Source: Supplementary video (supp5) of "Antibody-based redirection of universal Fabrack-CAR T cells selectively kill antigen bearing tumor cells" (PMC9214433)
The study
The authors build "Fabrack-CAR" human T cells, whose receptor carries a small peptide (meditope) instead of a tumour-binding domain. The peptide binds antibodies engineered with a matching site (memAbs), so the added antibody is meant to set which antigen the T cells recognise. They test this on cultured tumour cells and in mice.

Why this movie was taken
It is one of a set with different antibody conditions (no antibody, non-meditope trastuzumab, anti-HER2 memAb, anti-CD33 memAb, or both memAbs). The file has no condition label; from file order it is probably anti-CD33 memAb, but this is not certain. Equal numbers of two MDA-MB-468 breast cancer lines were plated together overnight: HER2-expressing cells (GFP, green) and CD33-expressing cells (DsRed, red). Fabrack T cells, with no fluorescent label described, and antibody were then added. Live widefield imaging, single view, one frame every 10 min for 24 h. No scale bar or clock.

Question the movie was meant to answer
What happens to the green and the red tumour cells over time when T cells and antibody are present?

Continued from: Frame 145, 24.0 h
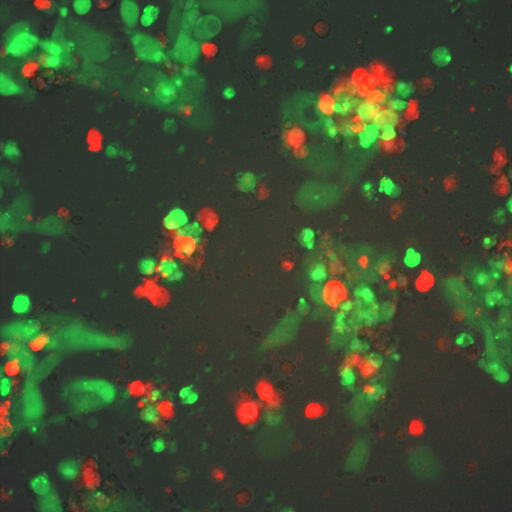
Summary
Fabrack T cells carry a meditope receptor, so a memAb should have to bridge them to HER2 or CD33 before they kill. Both tumour lines begin spread and intermingled. CD33 cells then fail singly. By 2.3 h some in the central and lower patches are clumped or blebbed, but most of the dim central sheet is still flat in transmitted light; it loosens into spindles by about 5 h and is largely gone by 9–10 h. One CD33 cell divides at 8.3 h, a lower-left patch holds to about 14 h, and the last conspicuous survivor becomes lobed by 20.5 h. Staggered loss fits contact killing that depends on when a T cell engages each target, but no killing contact was followed and granzyme delivery is inferred.

HER2 cells keep spreading and dividing, with clear divisions between about 3 and 9 h. Their losses rise from about 10 h, often beside CD33 debris. After 16 h clumps of dead cells travel and merge into mixed heaps, probably pulled by T cells; small unlabelled round cells ride with them. At 24 h HER2 islands remain attached, whereas no CD33 cell is clearly spread.

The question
The CD33 (DsRed) cells are lost steadily and almost completely, while the HER2 (GFP) cells are initially spared and later partly lost. The 0.0 and 8.0 h frames show the selectivity, 10.8 and 18.5 h show growing HER2 damage, and 24.0 h shows attached HER2 islands among rounded CD33 bodies. Shape is the guide, because dead cells keep their fluorescence and dim cells fade with the background. The sister movies, also unlabelled, make the cause clearer. In the first two of the set both lines are still broadly attached at 24 h; in the third the GFP cells are mostly lost while many DsRed cells stay spread; in the fifth both are largely rounded and heaped. With the file order, this fits no antibody, trastuzumab, anti-HER2 memAb, anti-CD33 memAb here, and both. Antibody-directed killing is therefore well supported, though each is a single field.

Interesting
1. HER2 cells die late, often beside CD33 debris. The far smaller GFP-cell loss in the first two sister movies argues against a purely spontaneous cause and favours bystander injury. In another HER2-mixed system, IFN-γ and TNF from engaged T cells killed antigen-negative neighbours (PMC11967296); Fas ligand also contributes to CAR T killing of solid tumour targets (PMC10837176). The late rise is fairly secure in this field; its link to debris is tentative, since some touching cells stay flat, and one of two HER2 sisters dies while the other survives. Test: score HER2 death against distance from debris in every antibody condition, block TNF, IFN-γ or Fas ligand, and plate HER2 cells alone.

2. CD33 cells die hours apart, and one divides midway. Low CD33, late T cell arrival or sublethal hits could each delay death; in melanoma cells, single T cell hits are often repaired, with a damage half-life near an hour (PMC8410835). The delay is certain, its cause unknown. DsRed brightness need not report CD33. Test: label T cells and surface CD33, add a caspase reporter, and relate death time to contacts and antigen level.

3. Dead-cell heaps travel, stretch and loosen in differing directions. Similar mixed heaps appear in the third and fifth sister movies but not in the two without strong killing, so activated T cells clustered within them are the probable motor, perhaps bringing killers to new neighbours. Confidence is moderate. Test: track labelled T cells, then inhibit their actin or block LFA-1–ICAM-1 adhesion.

